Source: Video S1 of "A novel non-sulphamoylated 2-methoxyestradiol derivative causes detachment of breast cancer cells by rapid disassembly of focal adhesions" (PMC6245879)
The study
The authors test EE-15-one, a non-sulphamoylated derivative of the oestrogen metabolite 2-methoxyestradiol, on cultured human breast cancer cell lines, and ask how it acts on the cells.

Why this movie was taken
To follow the actin cytoskeleton and focal adhesions live in cells exposed to the compound. MCF-7 cells on glass were transfected with LifeAct-mRFP (red, actin) and paxillin-GFP (green, focal adhesions); overlap looks yellow. The next day they were filmed at 37 °C and 5% CO2 on a confocal microscope with a 63× objective, with 5 µM EE-15-one. Single panel; no untreated control is shown in this file. Whether the compound was added before or at the first frame is not stated. The printed clock, read as h:min:s, runs from 00:00:00 to 01:33:15, about 15 s per frame over 374 frames; the caption says every 30 s, so the true interval is uncertain. Scale bar 20 µm.

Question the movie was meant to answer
Do the actin cytoskeleton and the paxillin-marked focal adhesions change during exposure to EE-15-one, and if so how and when?

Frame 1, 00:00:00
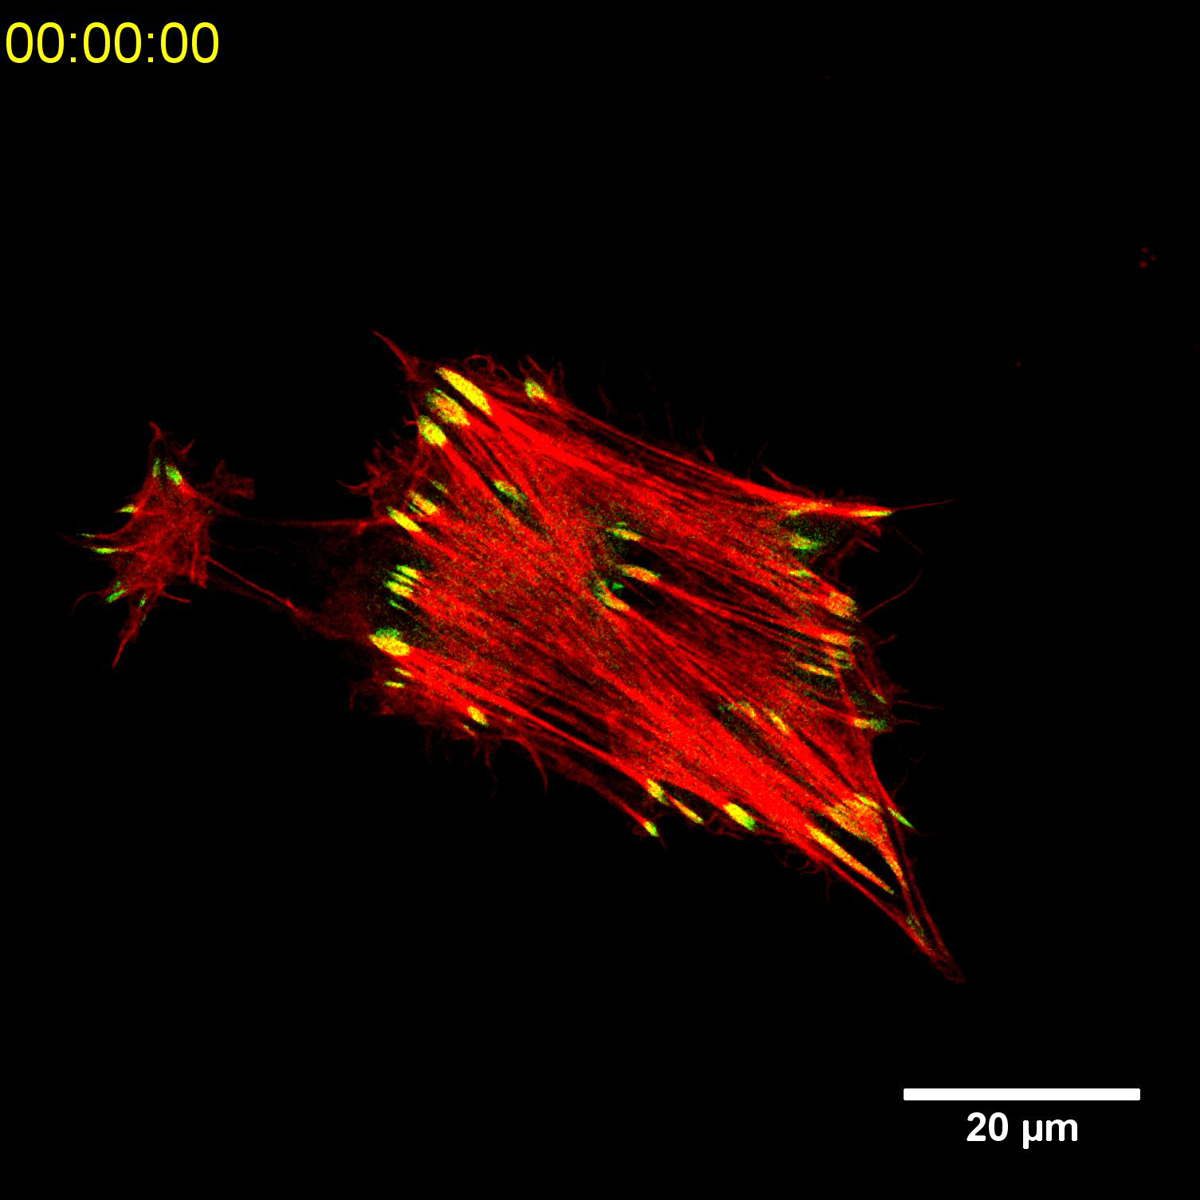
This MCF-7 cell holds itself to the glass through a tension-bearing system. Actin stress fibres, marked by LifeAct, pull on focal adhesions, where paxillin helps link integrins to actin and recruits signalling proteins. Myosin II generates the pull. In adherent cells generally, adhesions grow and mature under tension and disassemble when they turn over, partly under the control of microtubules, which are unlabelled here. The parent compound, 2-methoxyestradiol, binds the colchicine site of tubulin and disrupts microtubules [PMC7866274], and in another breast cancer line microtubule loss releases GEF-H1, activating RhoA and contractility [PMC7399486]. The experiment asks whether EE-15-one alters this actin-adhesion coupling.

The cell is well spread, about 60 µm long, and already strongly contractile: thick, nearly parallel stress fibres run along its long axis and end in elongated paxillin plaques, the longest 6–8 µm. Their size and alignment with the fibres suggest mature, loaded adhesions. They cluster at the two opposing ends, with a few beneath the cell body. Concave margins between anchored corners also fit inward tension, while fine protrusions fringe the edge and no broad lamellipodium is evident. A small actin-rich body with its own adhesions, joined by thin strands, could be a cell process or a neighbour. Without a pre-drug frame, this contractile state could be either baseline or an early response.

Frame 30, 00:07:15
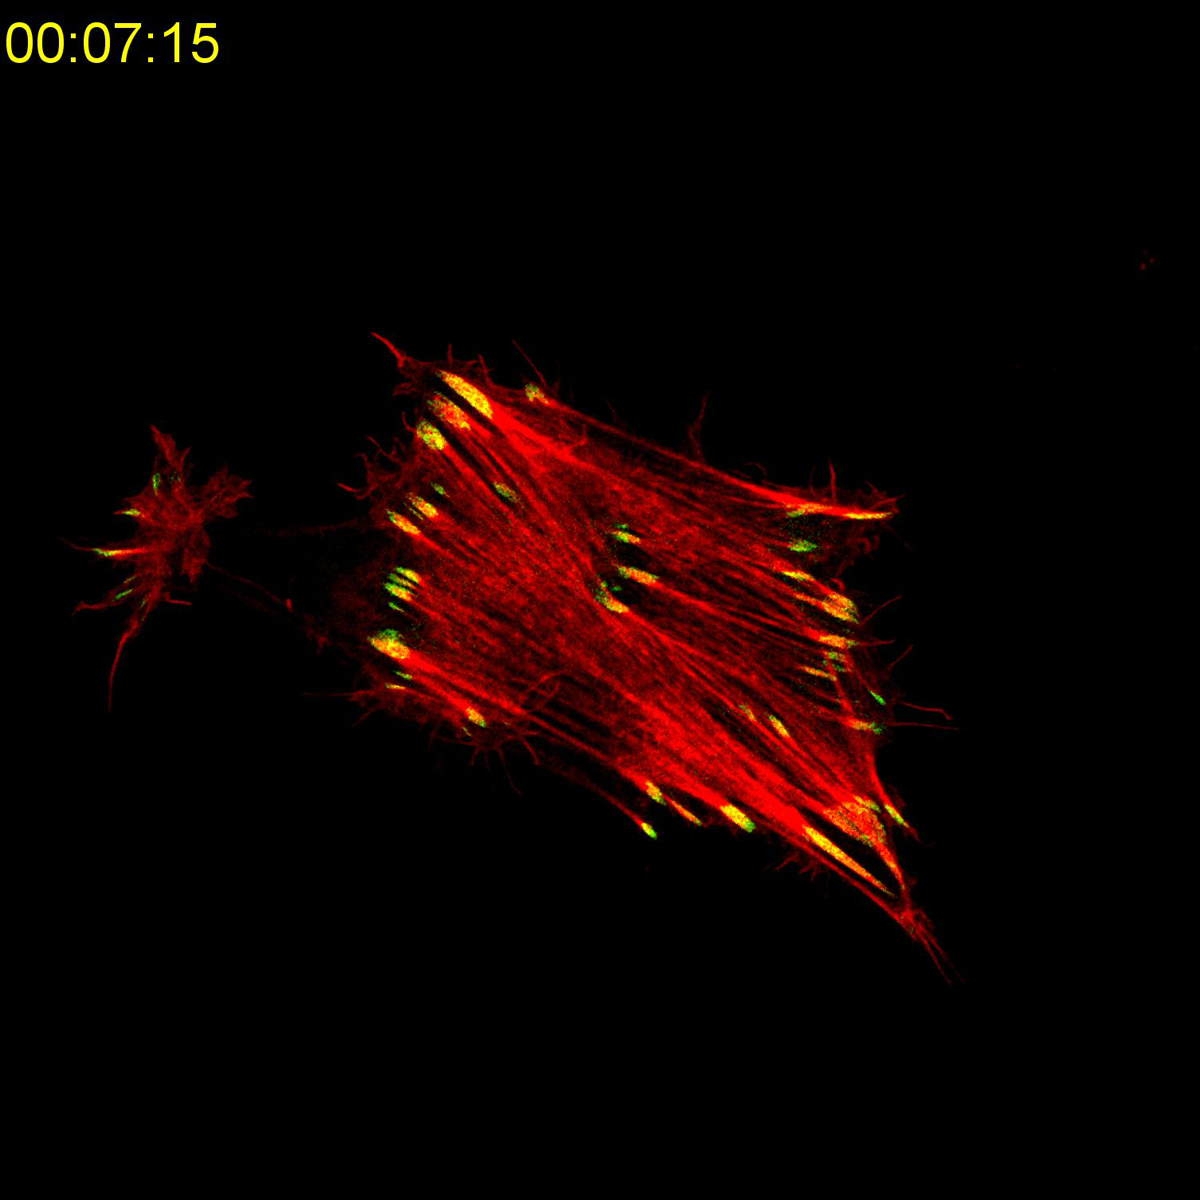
The cell keeps its load-bearing framework in place while remodelling the thinner actin at its edge. The large paxillin plaques at both ends, and those under the cell body, stay on the same stress fibres and within about half a micrometre of their sites, as expected of mature adhesions with traction and anchorage roughly in balance.

Turnover shows at the margin, where fine, probably filopodial, protrusions appear, bend and withdraw within minutes, without building a broad advancing front. The pointed tail gives up its own weak anchorage: small paxillin streaks beyond the last large plaques lose most of their signal, about three-quarters from the first minute to the end, and far faster than the large plaques. The tail thins with them until its fibres meet closer to the body, with only fine strands beyond, which fits slight local retraction after small adhesions disassemble. The small satellite becomes spikier and extends one process by about 3–4 µm, while its adhesions and connecting strands fade.

Diffuse paxillin and LifeAct signals also dim across the cell; bleaching or focus drift could explain this, so it is not evidence of protein loss. No clear compound-driven change in the main adhesions is visible yet.

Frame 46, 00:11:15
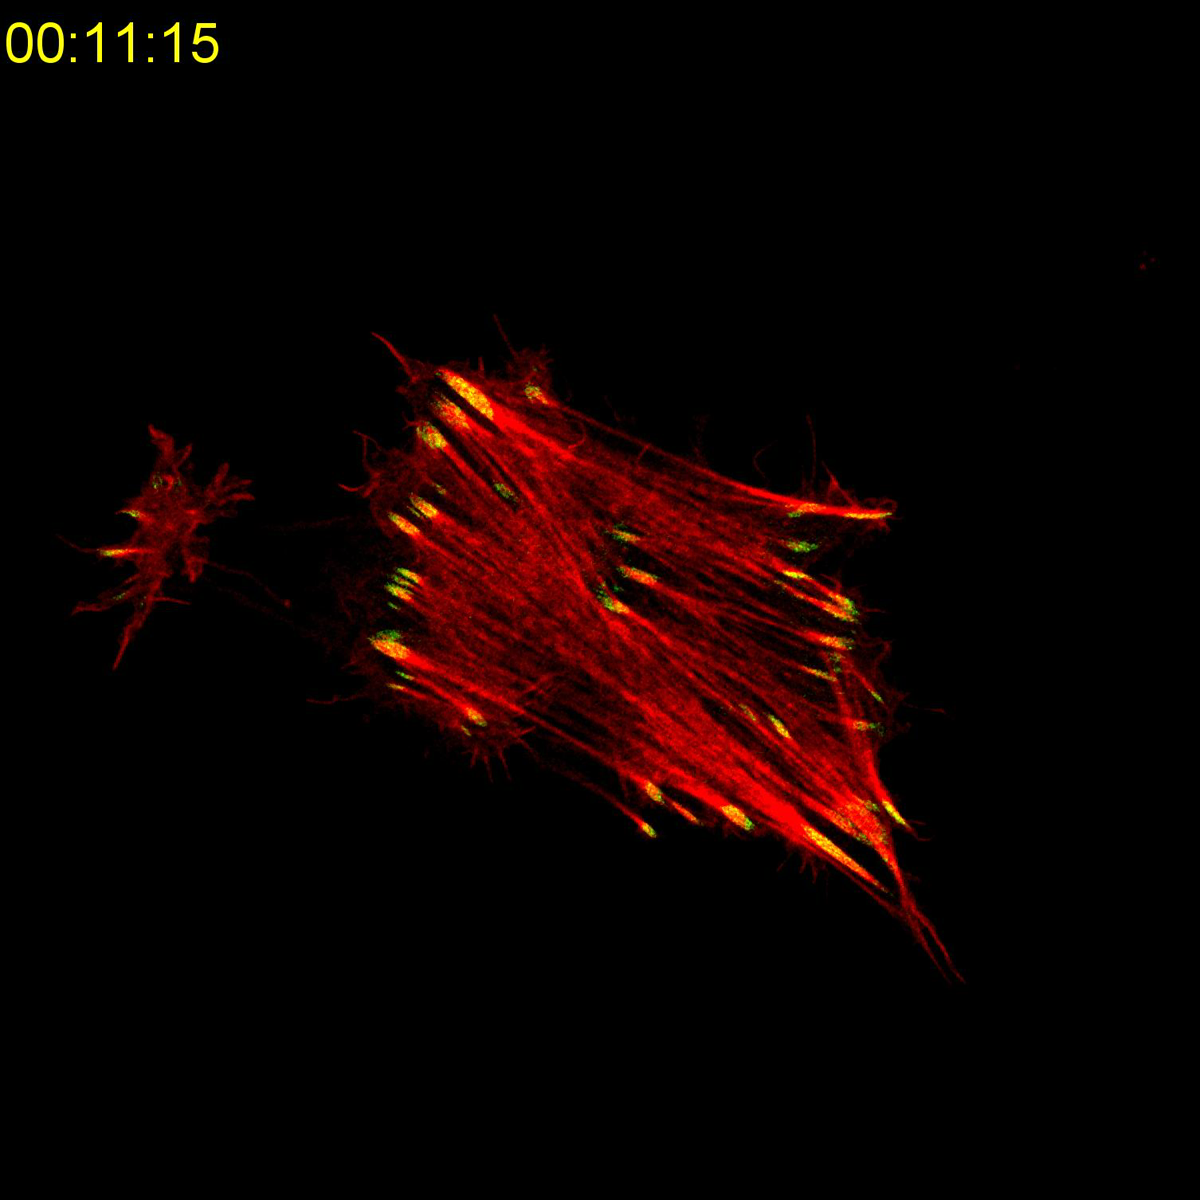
The cell keeps its main load-bearing connections while trimming the weakly attached actin outside them. The large paxillin plaques at both ends and under the body hold their positions, still joined to the same stress fibres, so tension and anchorage remain close to balanced over these four minutes.

At the pointed tail, the actin-rich knot beyond the last large plaques thins into two taut strands while their far tip stays put. Contractile actin is probably drawing cytoplasm inward and leaving retraction fibres fixed to the glass. Filopodia still come and go within a minute or so, and a small ruffle-like tuft forms beside one peripheral adhesion, so actin assembly continues at the edge.

The satellite's long process shortens by about 3–4 µm, roughly undoing its earlier extension. Several of its small adhesions fade, although one stays bright at a fibre's end. Because the whole field is dimming, the weakest plaques would drop out first, so their fading does not show disassembly. A compound effect cannot be separated from ordinary edge turnover here.

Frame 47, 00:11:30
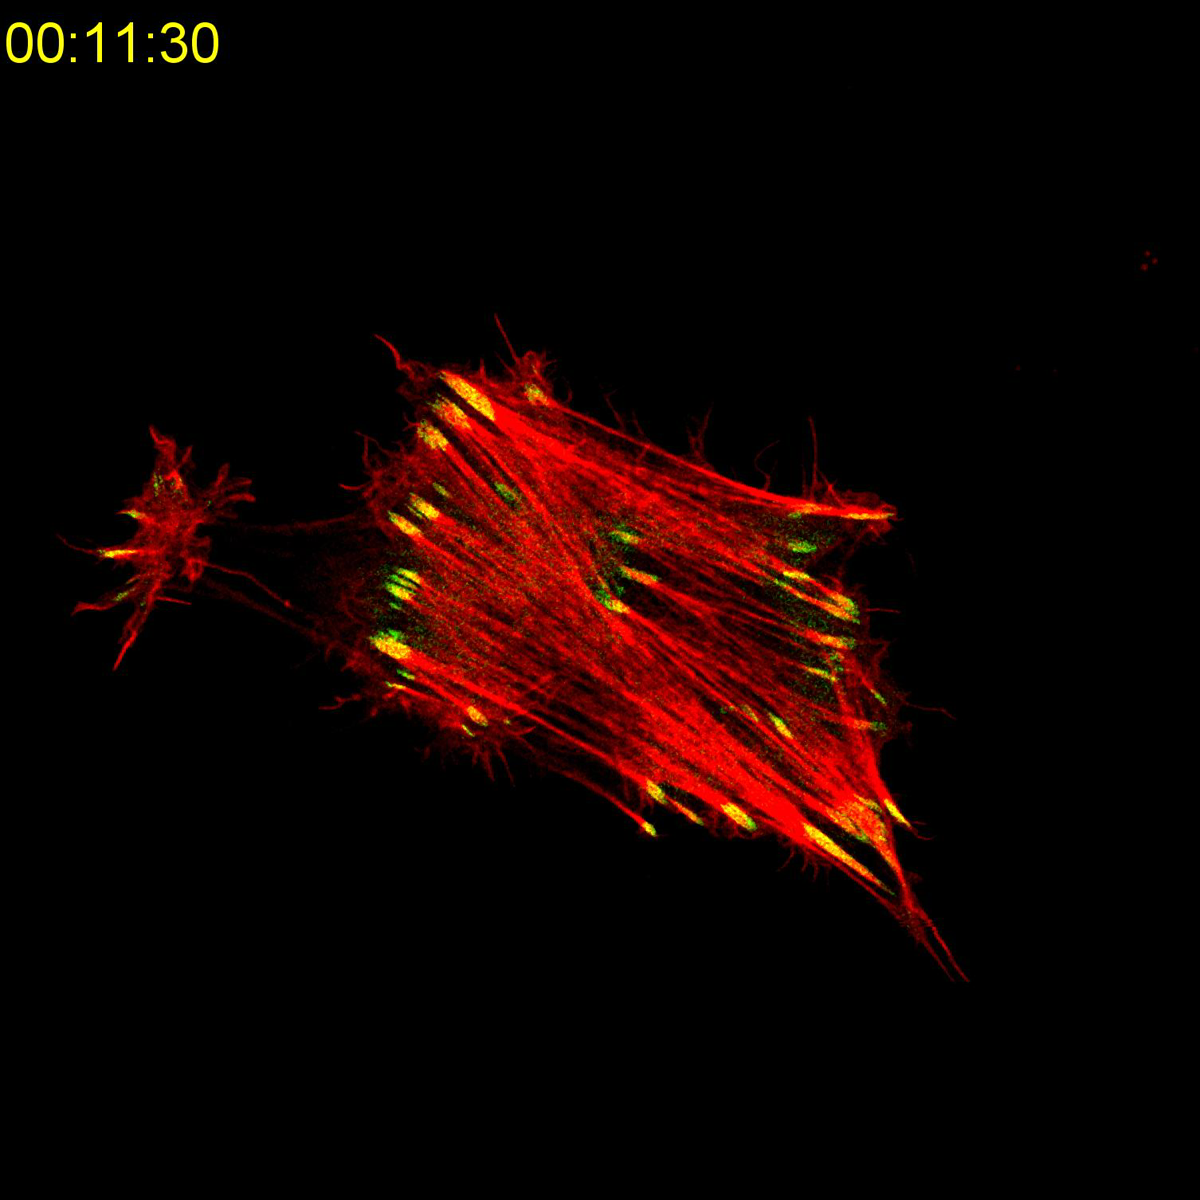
The cell's adhesion system is essentially unchanged over these 15 seconds. Stress fibres and paxillin plaques, including those beneath the cell body, keep their positions, lengths and pairings, so the cell still holds its tension against fixed anchorage.

LifeAct and paxillin both brighten across the whole cell and the satellite in one step. Actin assembly or paxillin recruitment is unlikely to rise everywhere at once without any fibre or plaque changing shape, so a focus or detector-setting correction is the better explanation. The diffuse paxillin between plaques is probably the cytoplasmic pool becoming detectable again, not protein released from adhesions.

The strands to the satellite and several of its small adhesions are visible again, so their fading was at least partly loss of detection. The tail, however, remains two thin strands, and the small paxillin streaks it carried at the start do not return despite the stronger signal, which favours real local adhesion loss and retraction there. No compound effect is evident.

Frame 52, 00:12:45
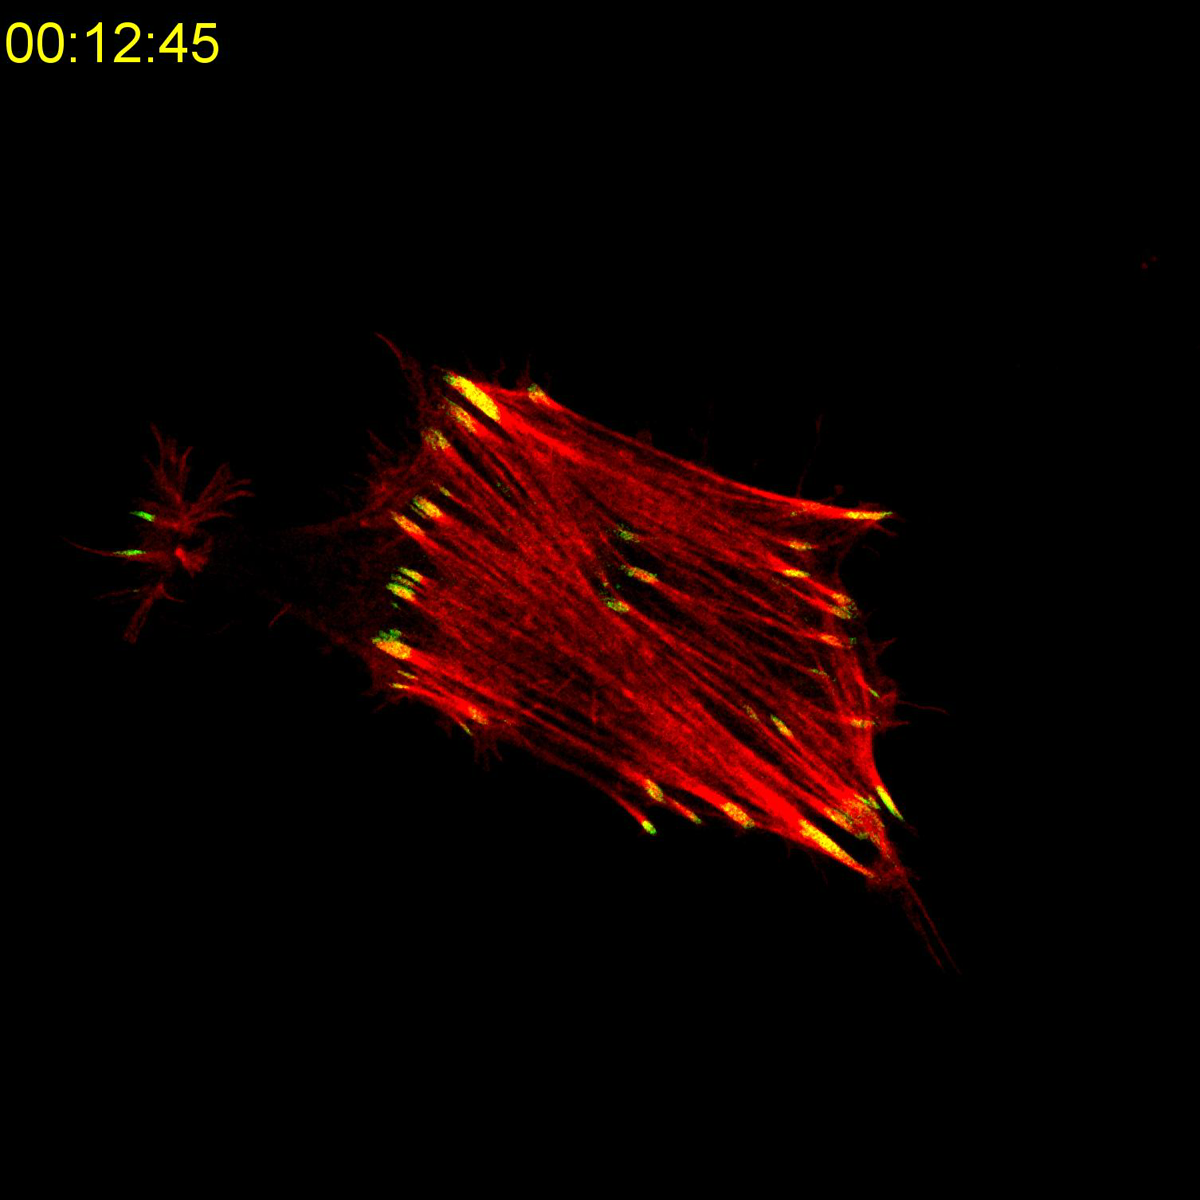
The cell is clearing fine actin protrusions from its margin and drawing in its pointed tail, while most load-bearing plaques hold their positions. The tufts beside the two upper corners shrink within the first minute and do not return when the signal brightens midway, so this is net loss of protrusions, although a few fine extensions persist or briefly lengthen. Filopodial actin is probably being disassembled or pulled back faster than it is rebuilt.

At the last step, actin where the tail fibres converge gathers into a knot about 2 µm nearer the body, and the outer end of the adjacent long plaque retreats by about 1.7 µm. This fits contraction pulling against a weakening anchorage. The same step also shifts and dims the whole field and changes fine structure as much as several minutes of ordinary filming, so a refocus or an unrecorded pause may be compressed into it, and the speed of retraction cannot be read. Some plaques along the tail-side margin also look slimmer, but only tentatively.

The satellite's lower process shortens, while two paxillin plaques remain. Its darker centre may be only a focus change. Contraction could explain the tail's shift, but a compound effect remains unproven.

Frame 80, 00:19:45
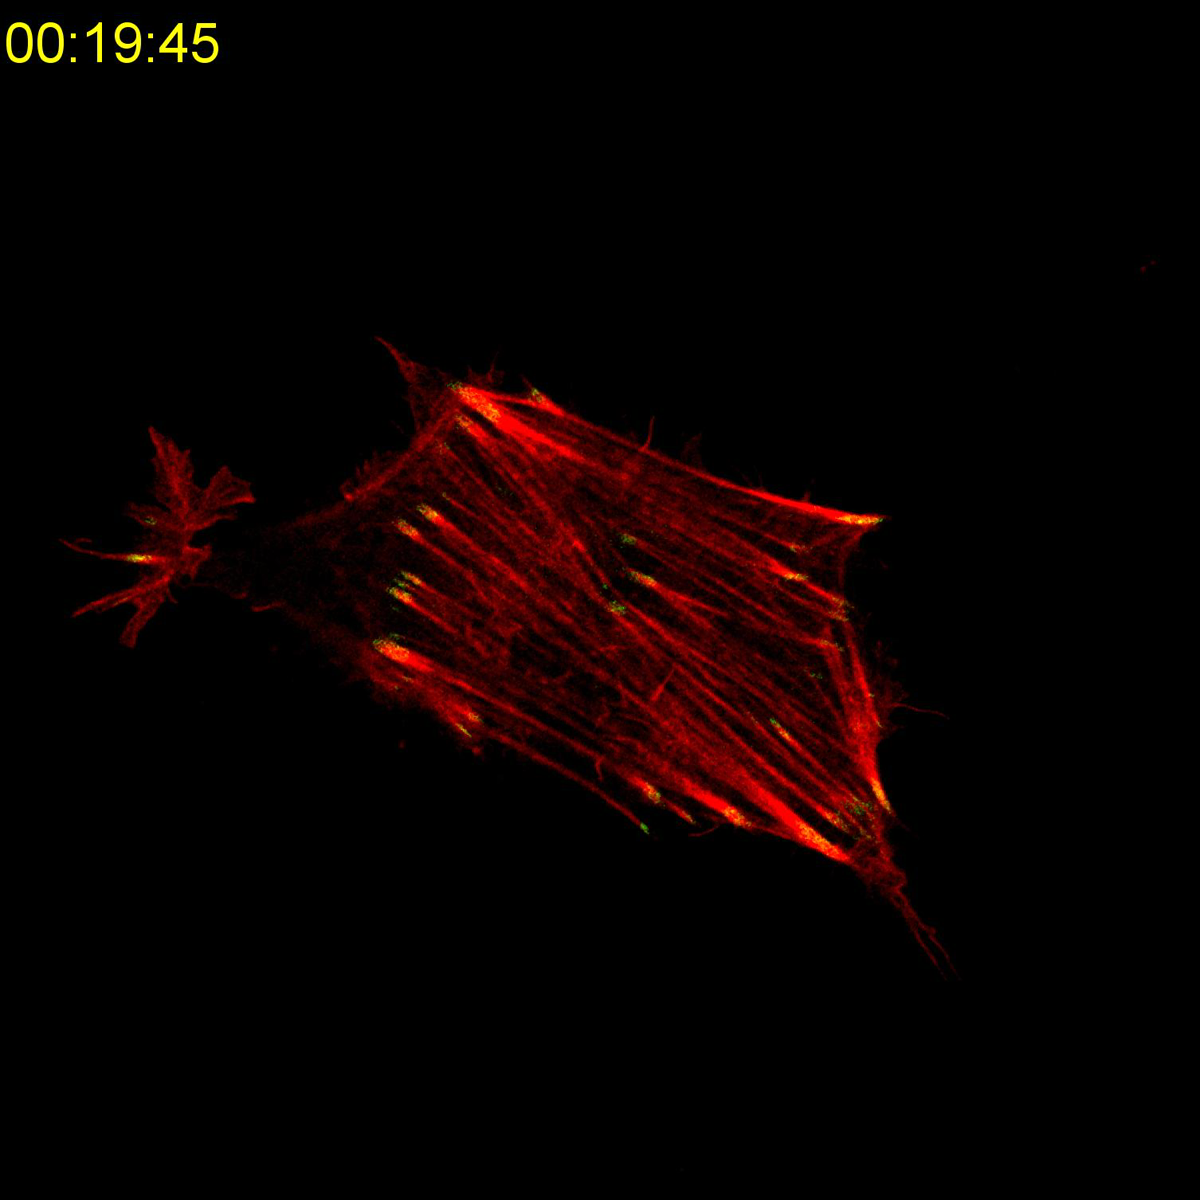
The cell is building a contractile rim toward the satellite while its interior array and several anchors weaken. Over these seven minutes the dim gap to the satellite gains LifeAct relative to the body about threefold. An actin arc forms from the upper corner along the satellite-facing margin, and bundles gather along the tail-side margin. Because overall signal and paxillin haze fall meanwhile, brightening cannot explain this; the cell is probably spreading or settling into a continuous neck that its margins bind under tension.

Parallel fibres under the body separate with wider gaps. The inner plaques at the upper corner fade more than their neighbours, and the large plaques there and at the tail slide or shorten inward by roughly 1 µm, mostly gradually. Contraction is probably outpulling weakened adhesions slightly. About 45 s before the end, the far upper corner plaque also draws in by almost 1 µm, but the whole field shifts in that step, so refocusing may contribute.

In the same step short curved actin filaments appear beneath the body alongside sharp plaques, probably near the basal surface, and the satellite's spikes look webbed. The satellite's upper plaque fades more than its neighbour. General adhesion disassembly is not shown, and new fine protrusions show edge assembly continues.

